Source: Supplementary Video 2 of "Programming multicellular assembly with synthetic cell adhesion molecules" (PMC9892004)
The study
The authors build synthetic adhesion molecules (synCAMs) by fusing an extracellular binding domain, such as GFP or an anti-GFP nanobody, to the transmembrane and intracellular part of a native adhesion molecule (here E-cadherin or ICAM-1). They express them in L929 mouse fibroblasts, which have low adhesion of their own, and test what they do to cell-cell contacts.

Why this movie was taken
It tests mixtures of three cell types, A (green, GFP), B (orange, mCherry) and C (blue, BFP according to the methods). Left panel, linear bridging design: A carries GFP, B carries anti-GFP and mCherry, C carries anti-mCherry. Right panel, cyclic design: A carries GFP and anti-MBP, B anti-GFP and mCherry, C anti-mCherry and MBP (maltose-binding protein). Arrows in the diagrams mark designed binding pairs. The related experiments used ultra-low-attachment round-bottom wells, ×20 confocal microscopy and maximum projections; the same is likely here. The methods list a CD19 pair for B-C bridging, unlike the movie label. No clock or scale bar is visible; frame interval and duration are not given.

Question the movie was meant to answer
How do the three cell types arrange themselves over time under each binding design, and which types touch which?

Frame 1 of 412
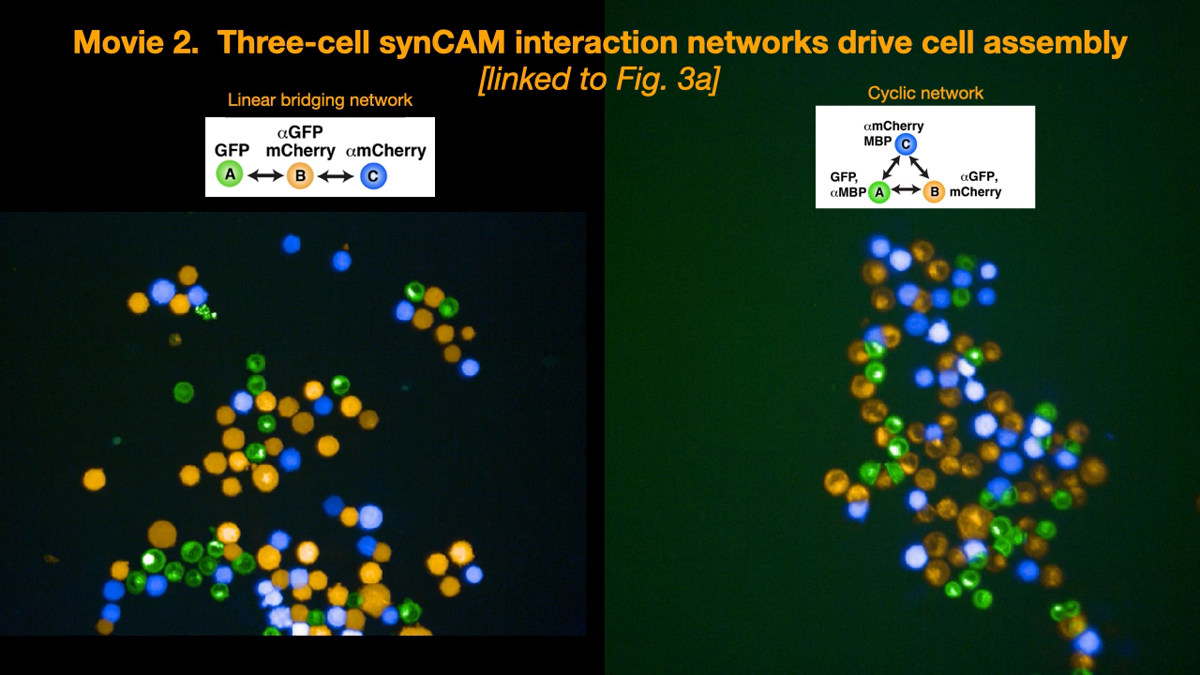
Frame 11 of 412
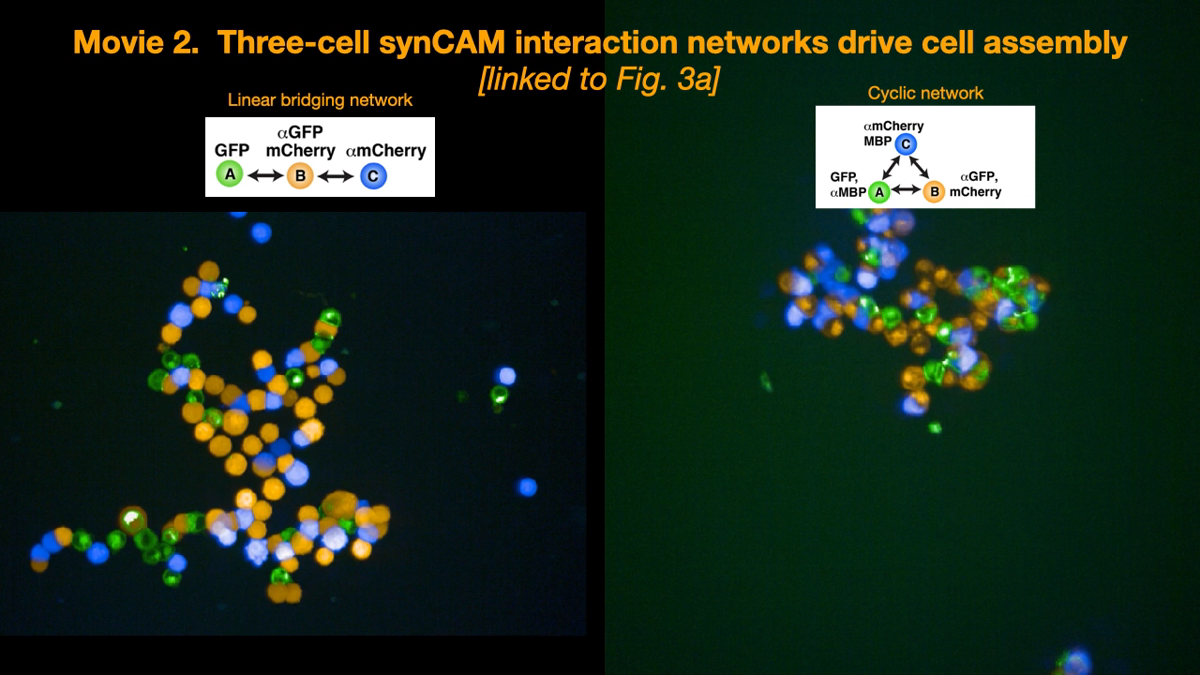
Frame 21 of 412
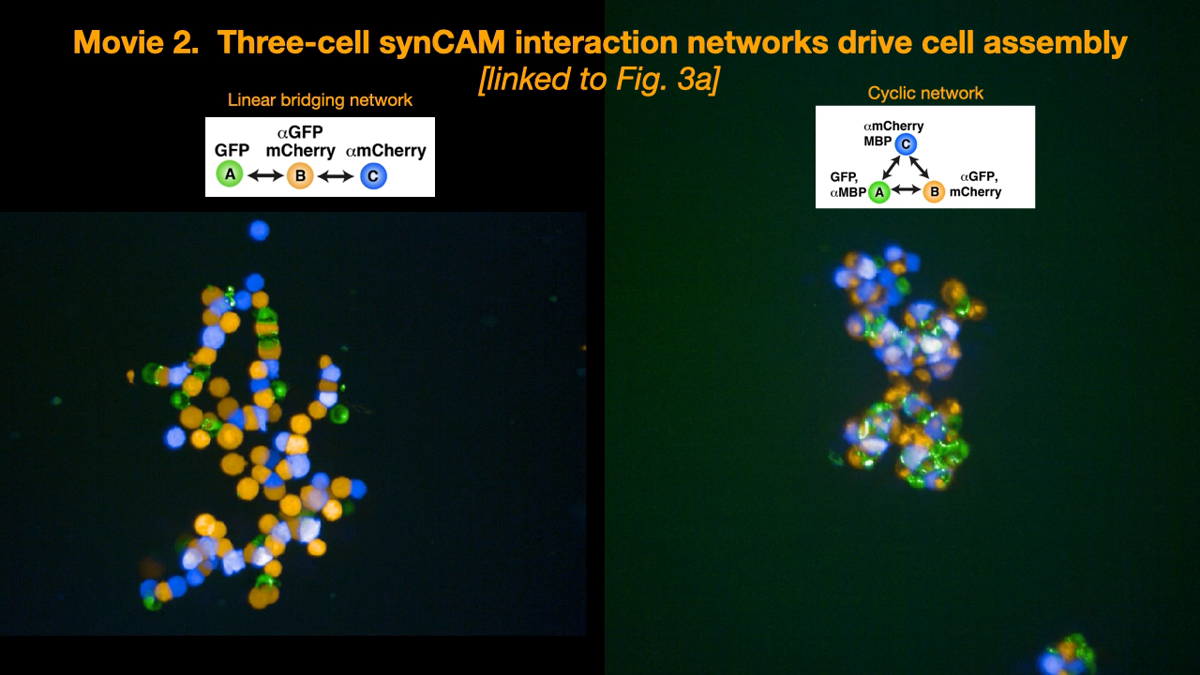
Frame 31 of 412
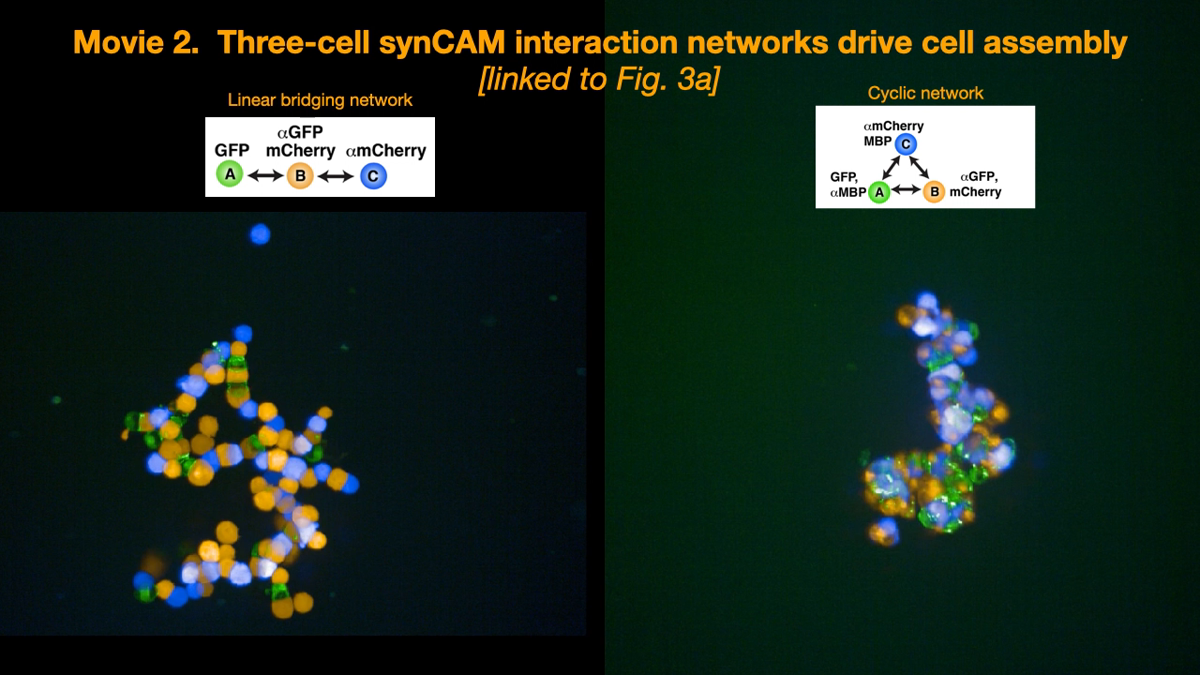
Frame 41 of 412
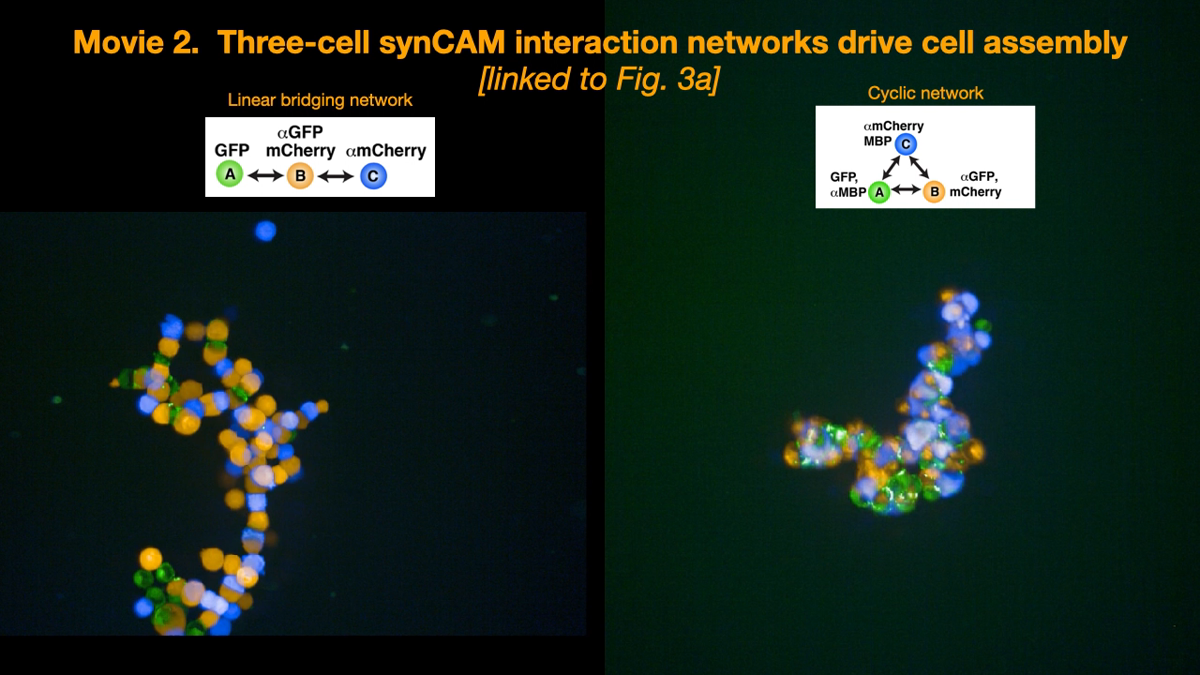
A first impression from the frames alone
The cyclic mixture keeps an A-rich end and a C-rich end that may be inherited from its starting layout. Seen by eye: at frame 1 many C cells lie in the upper part of the patch, while A and B cells are more common lower down. At frame 31 the column is C-rich and the base GFP-rich. At frames 41-71 the longer arm is C-rich. From frame 101 an A-rich corner sits opposite a C-rich end, and this axis is still recognisable at frame 241. The symmetric binding design predicts no axis, and the notes call this aggregate mixed. Inference: broad contacts with any unlike neighbour may jam cells early, so the aggregate mixes locally but keeps a large-scale memory of where cells started. The linear mixture, with weaker links, refolds much more. Unequal strength of the three binding pairs could also create an axis.

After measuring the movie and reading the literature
Three-way sticky cell clump keeps one lopsided axis
In the single clump filmed of three mutually sticky cell types, the green-rich end and the blue-rich end stayed opposite each other and turned with the clump for most of about a day, but it is not shown that this came from where the cells first landed.

The question of where this lopsidedness comes from is not settled. There is one cyclic aggregate, no replicate and no controlled start, and the one available test of descent from the first frame mostly failed: 1 of 4 starting patches was found again.

What is seen is firmer. When three cell types are built so that each binds the other two, the wiring diagram suggests no ends. In this clump the A (green) and C (blue) populations are offset by 0.62-0.97 of its radius of gyration at 25 of 25 time points, above shuffled controls. The offset survives background fitting and brightness-free scoring. When successive hours were aligned on fine cell texture, the axis followed the clump's rotation within 10 degrees in 21 of 21 steps from frame 31 on, but in 0 of 2 earlier steps. Direct comparisons over longer gaps agree in 5 of 6 cases; the longest, 14 h, does not.

The first reader's inheritance idea is therefore only partly supported. The axis is already large at frame 11, and the A-rich cluster can be followed from frame 11 to 31, but the C-rich lobe cannot. Counted cell by cell, the frame-1 bias is marginal (p=0.056). Jamming is also untested as a mechanism. The clump does stiffen, with hour-to-hour texture agreement rising from 0.25 to 0.75, yet fine texture is nearly lost over 14 h, and the offset dips and rises rather than staying fixed.

Nor can the effect be tied to the cyclic design. HA and EGFR two-type mixtures become nearly as stiff (0.64 and 0.62) while their early offset of about 0.5 mostly shrinks, although a weak offset remains detectable in many HA points (11 of 13). The linear panel is significant at 9 of 25 points and loses its axis late before some returns. Each contrast is one well seen in projection.

The premise of a symmetric design also needs correcting: the A-B bond carries E-cadherin tails and the other two ICAM-1 tails, so unequal bonds remain a live rival.

Fig. 4b and the passages read report contacts at 2 h, not a large-scale axis. Kinetically trapped aggregates are a known idea (PMC5006935). What remains new is modest: one measured case of a composition axis turning with a cyclic synCAM aggregate. Replicate wells filmed in 3D from mixed and split starts would decide the cause.

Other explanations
1) Early clumping or folding after frame 1 sets the axis (0.35; the other part of 'early-set'). For: frame-1 bias marginal and violent folding in frames 1-31. Against: one A-B chain and the A-rich cluster show some continuity.

2) Unequal bonds (0.2). For: Methods give A-B ECAD tails (GFP-ECAD/LaG16-ECAD) but B-C and C-A ICAM-1 tails, so the design is not truly symmetric; the rise 0.62 to 0.97 between frames 71 and 171 could be slow sorting. Against: already 0.85 at frame 11; differential adhesion usually gives core-shell, not one-sided, patterns (established knowledge). Not tested: needs replicates.

3) Imaging artefact (0.05). For: left-right background gradient (G 43 vs 38) and green-to-blue background drift; saturated C cells early. Against: survives background fitting and winner-take-all scoring, and turned about 120 degrees with the body between frames 41 and 101.

4) Stiffening specific to the cyclic design (0.1; not exclusive with the above). Against: HA and EGFR pairs end at 0.64 and 0.62 vs 0.75. For: the linear panel ends at 0.38, but its mix is 1:2:1 by Methods, it may tumble out of plane, and it too reaches 0.55-0.58 in the last two steps.

Remaining 0.1: projection or tumbling effects and unknown causes.

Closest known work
Nearest opened: PMC5006935, commentary on Pawlizak et al. 2015: cell aggregates can be kinetically trapped in a jammed, non-equilibrium state. Same: aggregates that may not reach equilibrium. Differs: natural cell lines, reproducible sorting, no tracking of a composition axis. Left as new: one designed cyclic mixture whose composition axis was measured to turn with the body (21 of 21 steps, n=1).
PMC7788919 (opened): ES aggregates sort radially and then invert. Differs: radial pattern driven by E-cadherin difference.
PMC4746622 (opened): cadherin phase separation makes 2D and 3D patterns with no prior cue. Differs: like-with-like sorting.
PMC8389523 (opening only): simulated sorting kinetics.
PMC6492944: not in the open collection, so not tested.

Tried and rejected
Registration of 11->21 and 21->31: weak or ambiguous (0.149 vs 0.111; 0.126 vs 0.119). Patch matching: frame-1 top C group, right C group and lower A group, and the C lobe at 11->21 and 21->31, land at wrong or tied places; successes were judged by eye with no shuffled control. First linear-panel dipole used only the largest connected piece, replaced by a multi-piece mask. First two-type rigidity run used 2-h steps, repeated at 1-h steps with the same two channels. 16-px blocks are smaller than a cell and over-confident; 24 and 32 px quoted. HA, EGFR and PCAD dipoles used 20-px blocks, so their p values are not strictly comparable. Movie 4 not opened; the no-synCAM panel of Movie 3 not measured.

